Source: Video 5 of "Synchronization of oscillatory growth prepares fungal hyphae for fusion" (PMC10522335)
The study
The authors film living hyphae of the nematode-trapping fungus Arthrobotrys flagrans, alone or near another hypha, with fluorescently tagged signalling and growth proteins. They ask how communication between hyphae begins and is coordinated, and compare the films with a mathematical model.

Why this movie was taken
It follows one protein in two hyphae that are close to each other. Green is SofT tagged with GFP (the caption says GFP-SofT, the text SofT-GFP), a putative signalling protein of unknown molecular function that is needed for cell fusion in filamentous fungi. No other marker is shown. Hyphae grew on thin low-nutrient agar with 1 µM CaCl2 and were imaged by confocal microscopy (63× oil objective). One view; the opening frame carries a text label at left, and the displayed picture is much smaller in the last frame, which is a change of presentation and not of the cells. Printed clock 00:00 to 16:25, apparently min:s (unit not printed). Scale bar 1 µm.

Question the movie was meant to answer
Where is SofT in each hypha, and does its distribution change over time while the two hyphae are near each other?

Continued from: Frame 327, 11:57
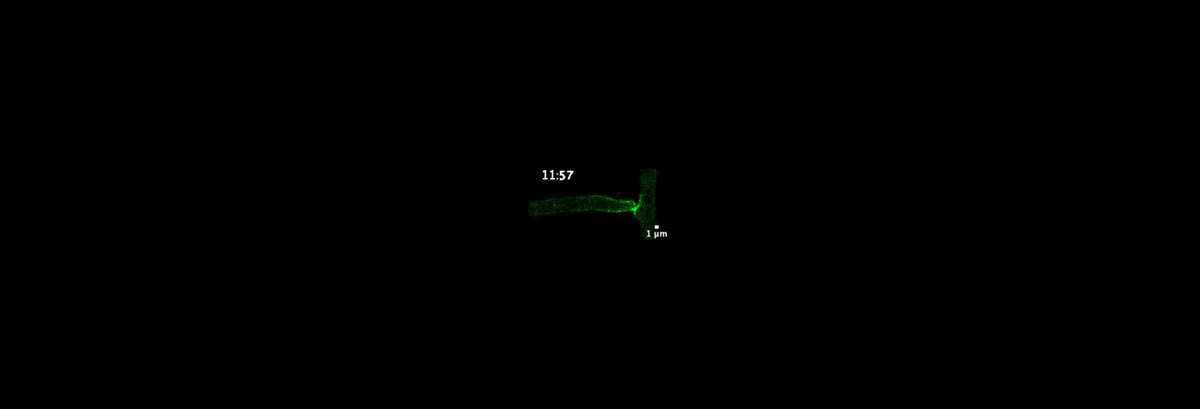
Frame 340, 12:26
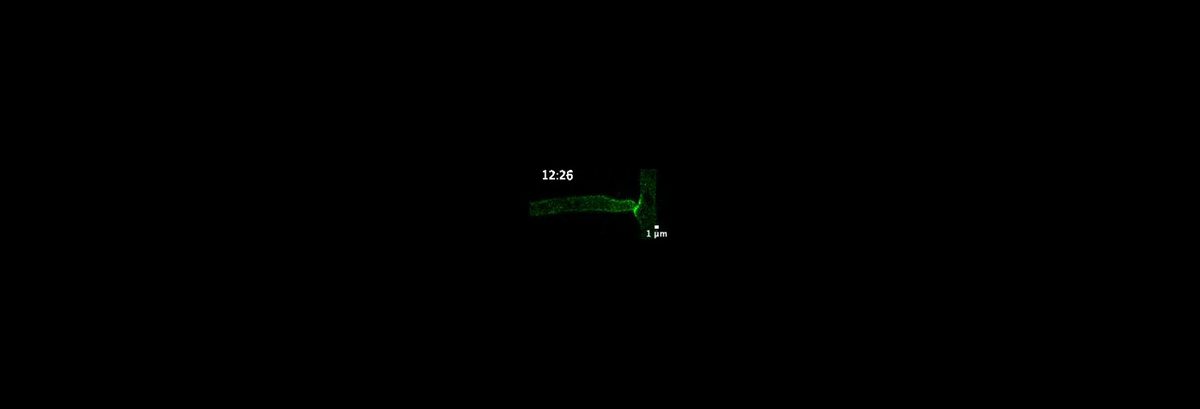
SofT is coming off the approaching hypha's rear flanks while staying concentrated where the two hyphae meet. The flank lines were strongest at 12:07-12:17 and have since become fainter and more broken, especially along the lower side, and the cytoplasm has filled, most clearly just behind the tip. The contact signal has grown from a compact spot into a continuous band across the face of the bulge, including its lower side, so SofT probably lines more of the apposed membrane.

The neighbour's shoulder line persists as the tip's flanks release, which fits the lag seen at 08:57. The retained band could be this delayed phase or the start of stable accumulation at contact. In *Neurospora* germlings, SO stops alternating at contact and accumulates at the contact site [PMC13075794]. Only the next cycle can separate these possibilities.

With SofT gone from the apex, the front of the tip cannot be separated from the band, so any further advance is hidden. The SofT-lined boundary still gives no sign of fusion.

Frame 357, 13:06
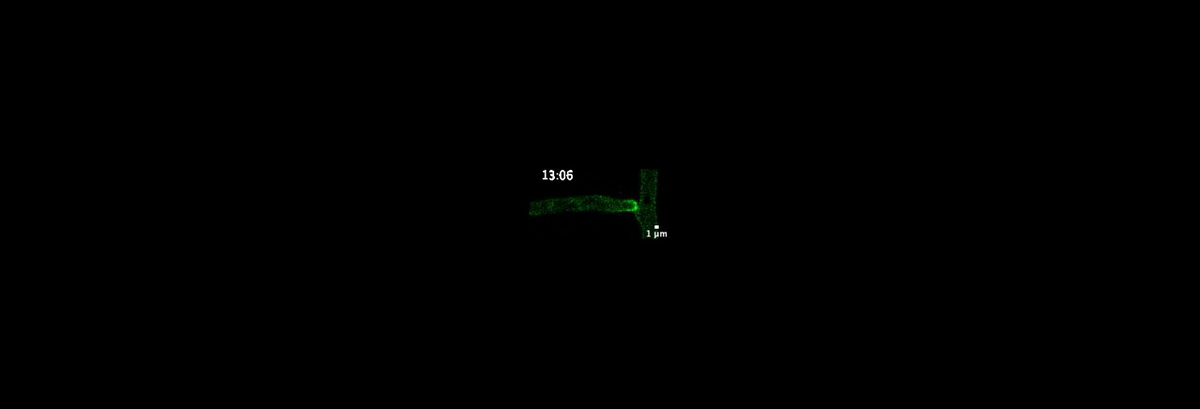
SofT has changed sides again, so the hyphae are still exchanging turns after apparent contact. From 12:46 the approaching hypha carries a bright crescent around its apex and the flanks just behind it, while its rear flanks have cleared. The neighbour has lost the continuous band across its bulge and the shoulder line, keeping only weak dots along its edges and a diffuse cytoplasmic pool.

This favours the first reading of the 12:26 band: a delayed phase, mostly in the neighbour's membrane, rather than the start of stable accumulation. This apical loading began about 100 s after the one at 11:07, within the earlier range.

The rounded dome is distinct again, and its front now lies about 0.6 µm beyond its position at 11:17-11:37. The neighbour has meanwhile begun to shift away from the tip by about a quarter of a micrometre. Growth has therefore slowed but not stopped: the tip is probably pressing into the bulge and pushing its partner aside while signalling continues. The SofT-lined apex and opposite states give no sign of fusion.

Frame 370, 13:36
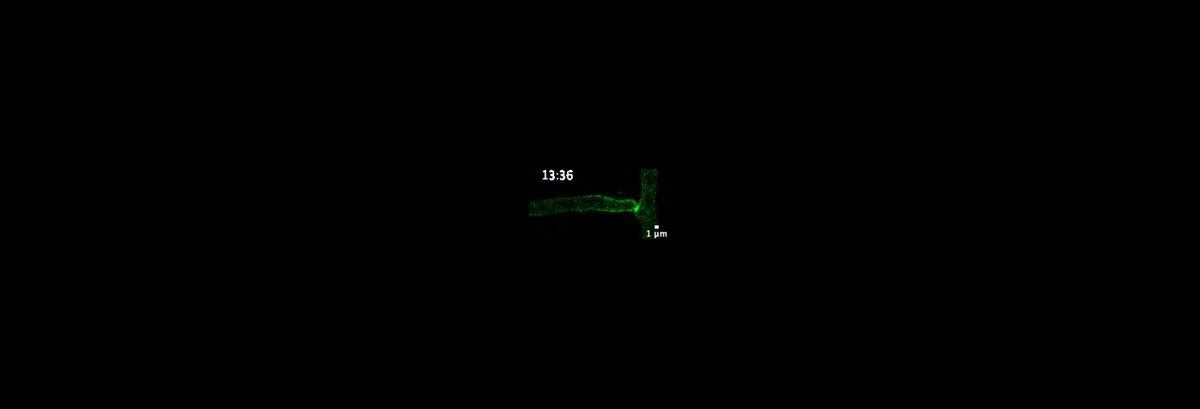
SofT in the approaching hypha has moved from its apical stage into its flank stage, so the cycle continues in contact with the neighbour. Within 30 s the crescent around its dome has largely cleared, and lines now run along both flanks for most of the visible hypha over a thinner cytoplasmic pool. The lining extends rearward by well over 10 µm, probably too fast for lateral diffusion in the membrane. The near and far flanks brighten within the same 10-20 s with no travelling front to be seen, so recruitment from the cytoplasm all along the flank is more likely, with release following at the apex.

The neighbour is reloading only at the bulge, as a short line on its shoulder beside an intense spot at the contact, which may combine both membranes. The contact signal had dipped at 13:16, as the dome crescent faded, and the compact spot appeared at 13:26. This closely resembles the flank stage at 12:07, about 90 s earlier, so the tip's rhythm and the neighbour's lagged loading both persist. Only the spot's survival through the next release would indicate stable accumulation. The tip has hardly advanced, and nothing shows the cytoplasms joining.

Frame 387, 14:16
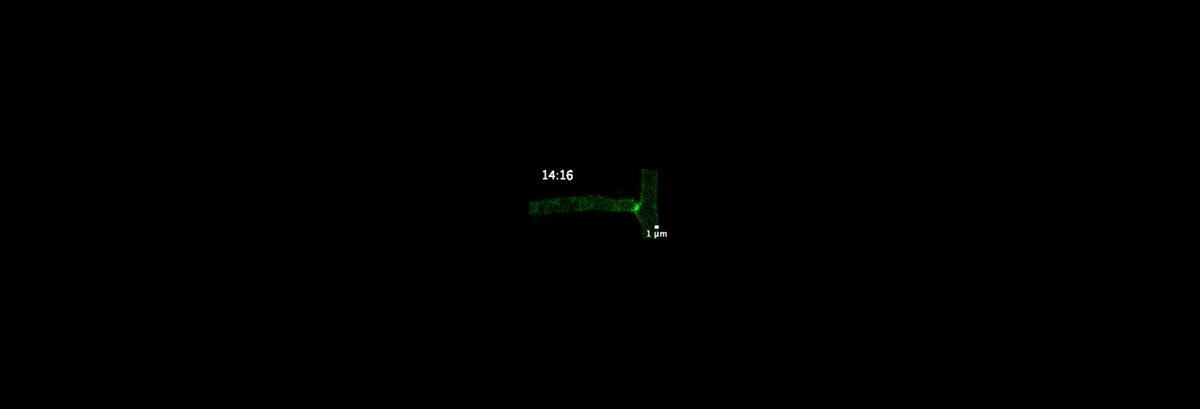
The approaching hypha has released SofT from its flanks back into its cytoplasm, while SofT at the contact remains concentrated. Over 40 s its long flank lines have disappeared and its interior has filled with grainy signal along the visible length. The neighbour has lost its short shoulder line and carries faint dots along both edges, as it did at 11:17 and 13:06. Release along the flanks but not at the contact suggests that SofT is retained or recruited there locally.

The contact spot has therefore passed the test I set at 13:36, but that test was too simple: an apical crescent is due again soon after 14:16, so the spot could include early reloading of the tip. It is compact and slightly broader, without a full dome crescent, which leaves stable accumulation and a new cycle both possible.

The tip has not advanced. Its cytoplasm remains brighter than the neighbour's right up to the contact, so there is no sign of the two mixing.

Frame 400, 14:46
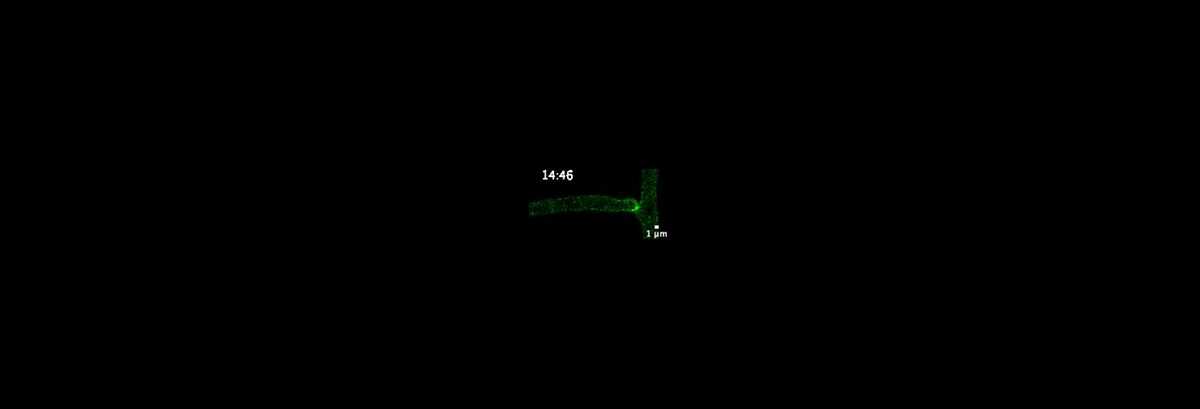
The approaching hypha has started another SofT cycle while the contact pool remains. SofT first intensified at the contact at 14:26, when the flanks were still bare, which is probably the tip's apical stage merged into the contact spot. By 14:46 the spot is a little dimmer and SofT lines both sides of the tip and runs back along both flanks as dotted lines over a thinner cytoplasmic pool. These lines are weaker and more broken than at 13:36, so this is an early stage of loading, in the usual apex-then-flank order.

In the neighbour, SofT is mostly cytoplasmic, with no distinct line on the bulge's shoulder beyond a faint brightening at 14:26. Earlier flank stages usually coincided with loading there, so its response is either late or now confined to the contact, where the two membranes cannot be separated.

The contact spot has lasted through release and into reloading, which strengthens the case for local retention, but renewed flank loading shows that this has not replaced the oscillation. The tip has hardly advanced, and the hyphae's different SofT patterns give no sign of fusion.

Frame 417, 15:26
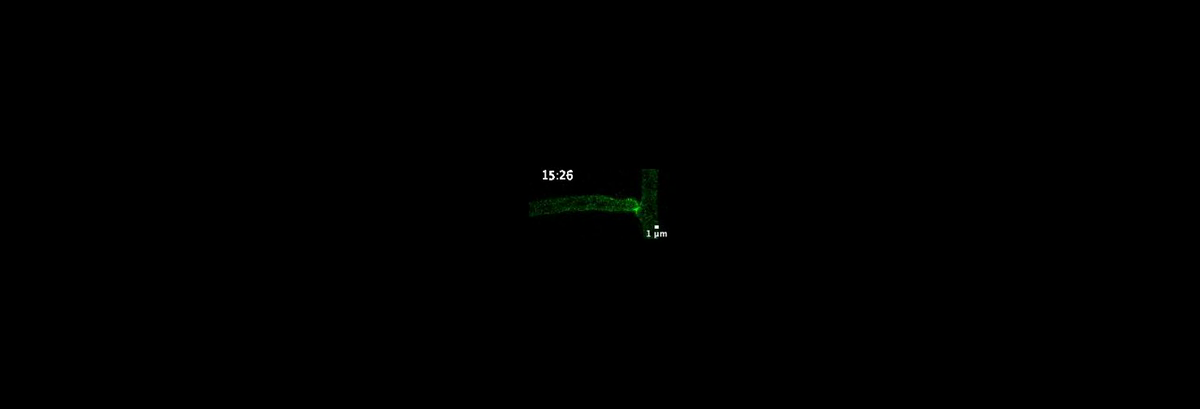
The approaching hypha has completed another SofT cycle, while SofT at the contact stays concentrated. The dotted lines of 14:46 were indeed early loading: by 15:06 they had become continuous along both flanks, strongest toward the tip, over a thinner cytoplasmic pool. By 15:26 they are faint and broken and grainy signal fills the interior again. Flank lining was strongest near 12:10, 13:36 and 15:06, so the oscillator runs at about 90 s, if anything slightly faster than the 110-130 s seen before contact.

The neighbour has changed its behaviour more. Its shoulder stayed unlined even at the tip's full flank stage, when it used to load, so any membrane SofT it has is probably now confined to the contact. The contact signal has survived a second flank release, dimming only slightly, which makes local retention more likely than early reloading alone, although the two membranes there cannot be separated.

The tip has barely advanced, but the neighbour continues to be displaced slightly away from it, so the tip is probably still pushing. There is no sign of the cytoplasms joining.

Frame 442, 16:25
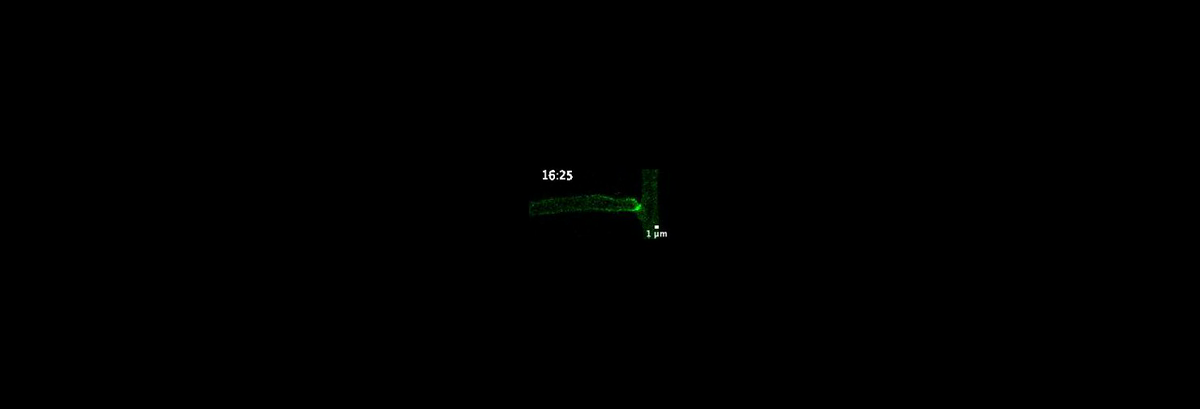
The approaching hypha has loaded its membrane with SofT once more, so its oscillator is still running when the recording ends, more than five minutes after apparent contact. The interior was grainy and the flanks bare until about 15:56; by 16:16 the cytoplasmic pool has thinned and lines have returned along both flanks, most strongly near the tip. This comes about 80 s after the lining at 15:06, close to the previous intervals, and the stage may not yet be complete.

The contact signal is a thick, bright patch, but it fluctuates rather than grows. It was already at its brightest at 15:56, before the flanks loaded, dimmed slightly by 16:16 and recovered by 16:25, and it is no stronger than at 14:26. It probably combines a retained pool with the tip's apical stage and perhaps the neighbour's own loading. The neighbour again shows no shoulder line, only diffuse signal and scattered dots, so its visible turn-taking has faded or is hidden within the contact patch.

Retention at contact therefore coexists with cycling. In *Neurospora* germlings, SO accumulates at the contact site, yet its partner EOP-1 continues to oscillate there [PMC13075794], so the two are not exclusive. The neighbour now lies about 0.5 µm from where it was before contact, displaced away from the tip, which is probably still pressing on it. The two cytoplasms still look different, so the movie ends with signalling at contact but no evidence of fusion.

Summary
SofT moves repeatedly between cytoplasm and cell membrane in two hyphae that are growing together. In the approaching hypha it loads at the apex, extends back along both flanks as the cytoplasmic pool thins, and is then released. Flank lining recurred ten times between 00:39 and 16:25, at intervals of about 110 s at first, 130 s around 06:28-08:37, and 90 s after contact. The neighbour, which has no apex at this site, concentrated SofT into a side patch by 00:49. A bulge grew there toward the tip, and its patch also came and went, usually 10-20 s after the tip's flank lining, with extra loadings at 01:39, 05:28 and 09:37. Both hyphae were quiet together from about 06:58 to 08:17.

The tip crossed a gap of about 7 µm at roughly 0.5 µm per minute, curving toward the bulge, and apparently made contact near 10:57-11:17. Growth then slowed but did not stop at once: the tip front moved on by about 0.6 µm by 12:46, and the neighbour was displaced by about 0.5 µm by the end. The tip's cycle continued, a bright contact pool persisted, and the neighbour's visible shoulder loading faded after 13:36. No fusion was visible. The rhythm probably coordinates signalling across the gap, but this movie does not test SofT's function.

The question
The movie answers this clearly for location and change, and partly for coordination. SofT is at the apical dome (00:00), along the flanks (04:18, 13:36), in the cytoplasm (07:48) and, in the neighbour, on the bulge facing the tip (04:18, 10:47). Its distribution changes within tens of seconds in both hyphae. Opposite states at 03:09, 10:07, 10:47 and 13:06 support alternation, whereas shared loading at 04:18 and shared release at 07:48 show that it is not strict. Late contact signal (16:25) cannot be assigned to one membrane. The neighbour's loadings are irregular, about 40-140 s apart. Proximity is not needed for cycling itself: in the study's movie of a single growing hypha with no other in view (Video 1), SofT also cycles, about every 160 s. What the neighbour adds is therefore probably timing and the side patch, which one pair cannot prove.

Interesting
1. SofT loads apex-first, then lines the flanks 20-40 s later over 10 µm or more (13:06 to 13:36). The flank brightens along its length within 10-20 s, with no resolved front, so recruitment from the cytoplasm is more likely than spread within the membrane. I am fairly sure of the order, less so of the mechanism. Faster volumetric imaging with a membrane marker, plus photobleaching of the flanks, would test it.

2. The neighbour's loading follows the tip's flank lining by 10-20 s before and just after contact (correlation about 0.7-0.9), so the hyphae may be coupled with a lag. I am moderately sure, as the neighbour also loads between the tip's cycles and this is one pair. The same analysis over many pairs would test it, as would briefly perturbing one hypha and timing its partner's response.

3. SofT stays at the contact while the approaching hypha keeps cycling (13:26 to 16:25), and the pool fluctuates without growing, brightening both between flank stages (14:26, 15:56) and during them (15:06, 16:25). Two apposed membranes still taking turns could produce this. Persistence is clear, but its membrane and role are not. Differently tagged SofT in each hypha, with a cytoplasmic mixing marker and longer filming, would test it.

